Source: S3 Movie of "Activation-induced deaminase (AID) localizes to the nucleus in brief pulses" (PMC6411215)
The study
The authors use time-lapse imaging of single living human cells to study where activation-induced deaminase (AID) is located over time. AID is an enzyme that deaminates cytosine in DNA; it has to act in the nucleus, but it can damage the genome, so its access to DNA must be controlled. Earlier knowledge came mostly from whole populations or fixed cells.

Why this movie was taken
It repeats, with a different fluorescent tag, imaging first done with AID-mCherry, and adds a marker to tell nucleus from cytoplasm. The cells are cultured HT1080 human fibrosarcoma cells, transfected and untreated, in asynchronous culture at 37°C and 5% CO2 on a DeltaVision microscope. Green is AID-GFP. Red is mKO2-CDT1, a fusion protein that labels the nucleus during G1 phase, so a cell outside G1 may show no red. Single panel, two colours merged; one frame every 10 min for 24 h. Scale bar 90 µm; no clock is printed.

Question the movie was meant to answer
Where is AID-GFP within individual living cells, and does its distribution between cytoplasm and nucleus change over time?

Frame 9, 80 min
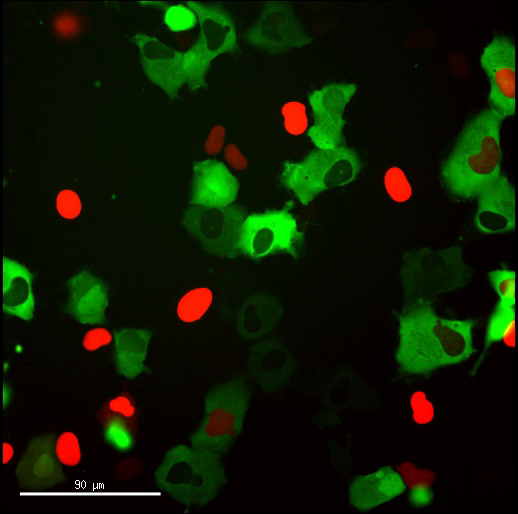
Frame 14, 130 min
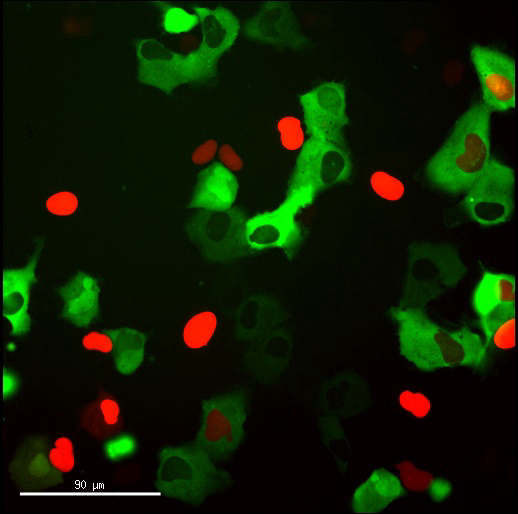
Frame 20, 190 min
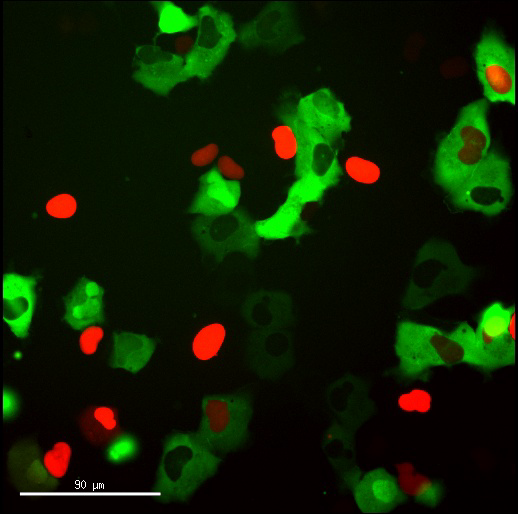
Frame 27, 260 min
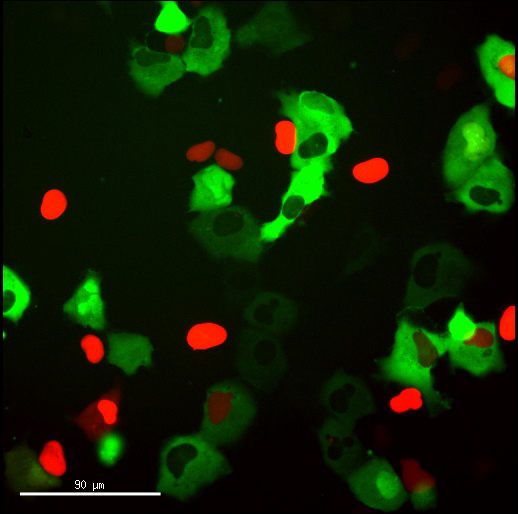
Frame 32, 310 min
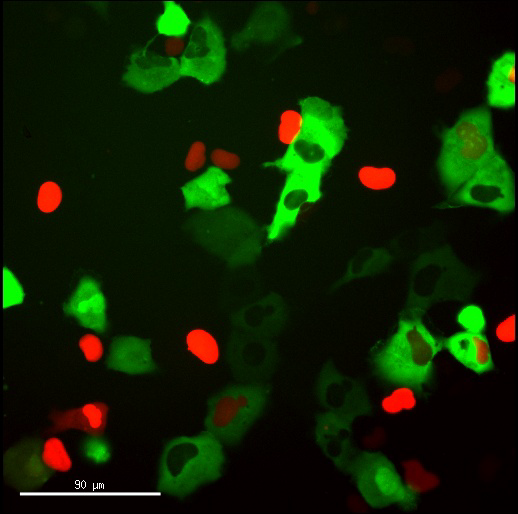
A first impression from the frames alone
A nucleus with sustained AID enrichment seems to reshape into bright round bulbs. Seen: one elongated bright region at 80 min becomes, by 120, a small intensely bright round body beside a lobed bright region. The bulb is larger by about 190, and two bright round bodies persist to about 490 before merging into an evenly bright cell near 530. The notes mention only lasting enrichment. Inference: this may be nuclear blebbing, budding or fragmentation in a cell with failed compartmentalisation, with AID most concentrated in the bulb. Bulbs with weak lamina are known rupture sites in other cells. An AID-GFP aggregate or cytoplasmic body is a serious alternative, since no CDT1 marks the nucleus here.

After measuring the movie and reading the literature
A bulb grows from a bright AID-filled body
In one cell a bright, AID-filled body that may be the nucleus pushes out a round bulb that nearly separates and then disappears; two marked nuclei in two other movies carry or form bulbs, so ordinary nuclear lobing is the likeliest reading, but this cell has no marker to prove it.

AID is a DNA-mutating enzyme normally kept out of the nucleus, so a nucleus that stays full of it and changes shape would be worth noticing. The decisive test, a DNA or nuclear marker in this cell, does not exist: its red channel holds only noise. That the bright body is a nucleus is therefore inference.

What is seen, in one cell: a smooth bright oval grows a tip at 90-100 min, which becomes a bulb about 8 um wide. The neck dims from 192 to 152 grey levels while the bulb peak rises from 203 to 254. The later story needs correcting. This bulb fades between frames 29 and 31 while whole-cell GFP keeps rising. The two later round bodies arise when the remaining body constricts at frames 34-37. AID is not shown to be most concentrated in the bulb: at frame 20 bulb and opposite pole both average 202, and clipping affects later frames.

Other cells make a nuclear reading plausible. In one CDT1-marked cell of this movie AID rises to 1.76 times the cytoplasm and fills the lobed nucleus. In S10 one nucleus marked by AID-F193A-mCherry has the same lobed-body-and-bulb form, and twice AID-GFP enters the bulb while the nuclear mutant falls. In S2 one CDT1-marked nucleus in a cell without visible AID-GFP pushes out and withdraws a bulb. So at least one bulb forms without visible AID-GFP. These were two hand-picked nuclei, not a survey.

Several results point the other way. The S10 bulb never exceeds the cytoplasm in AID-GFP (maximum 0.98), is dimmer than its nucleus, and was already there at frame 1. Neither marked bulb is AID-bright for hours. In the target a dim round area beside the bright bodies could be the true nucleus; its contrast was not measured. Published HT1080 blebs last 13.1 h on average, against about 200 min here. I put nuclear lobing at about 55% and a cytoplasmic accumulation at about 30%.

The text passages and word searches show no discussion of nuclear shape or rupture. Fig 1B shows another S3 cell; Fig 5A prints the bulbed S10 nucleus without comment. Nuclear blebbing in HT1080 is known, in about 4% of nuclei, and its life history is described in PMC13761373. Rupture, DNA in the bulb, lamina loss and any causal role of AID are untested. A DNA dye and an NLS reporter would settle the case and show whether ruptured nuclei account for any AID pulses.

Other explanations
1. Cytoplasmic or perinuclear accumulation, aggregate or inclusion, with the dim area as an AID-poor nucleus (about 30%). For: dim rounded area between bodies, steadily rising expression (122,826 at frame 1 to 238,539 at frame 42), dim centre at frames 69-100, bulb brighter than expected from marked bulbs. Against: at frames 2-9 the bright region is one smooth oval of plausible nuclear size, and by eye the dim area is not as dark as AID-excluded nuclei (about 0.4 of cytoplasm in the marked cell). This contrast was not measured.
2. Nuclear fragmentation or early death (about 8%). For: rounding and brightening. Against: the cell is still intact at frame 145.
3. Focus, overlap of thick regions or clipping as the whole explanation (about 7%). Against: growth and neck thinning precede heavy saturation.
4. Fate of the bulb: rupture, retraction or tilting over the main body cannot be separated in one plane; S2 shows that retraction occurs.

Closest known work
Nearest, PMC13761373 (opened in passages): time-lapse NLS-GFP history of nuclear blebs in MEF and HT1080; over 80% of resolved blebs precede rupture; HT1080 blebs last 13.1 h on average. Same: bulb formation, persistence and loss, same cell line. Differs: true nuclear reporter, rupture scored, no deaminase, and longer lifetime than the roughly 200 min here.
PMC11988277 (opened in passages): about 4% of untreated HT1080 nuclei blebbed by H2B-mCherry.
PMC12669966 (not opened, abstract): lamin B1 loss marks ruptured blebs.
PMC7529418 (not opened, abstract): spontaneous nuclear membrane ruptures.
PMC6411215, the source (opened): AID pulses; Fig 5A pictures an uncommented bulbed nucleus.
What is left as new: only an unmarked cell with long-lasting AID in a body that buds. The searches returned no paper on AID in nuclear blebs.

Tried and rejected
Residual CDT1 red in the target cell: only compression noise. Three-level segmentation merged bulb and body in many frames; replaced by peak, saddle and excess signal. Bulb-to-body brightness as concentration: rejected for saturation and thickness. Claim of two bulbs persisting from 190 to 490 min: rejected. CDT1 leakage during the pulse of the marked cell in this movie, as a sign of rupture: not supported; mean nuclear red stays 49-56 and only the thresholded area (640 to 485 px) and surrounding red (12 to 17) change. Solidity of CDT1 nuclei in the main movie (0-3 of 11-14 below 0.92 per sampled frame): overlaps and debris make it useless as a blebbing rate. Not run: measurement of the dim area against cytoplasm, and systematic bulb counts in S1, S2, S8 and S10.

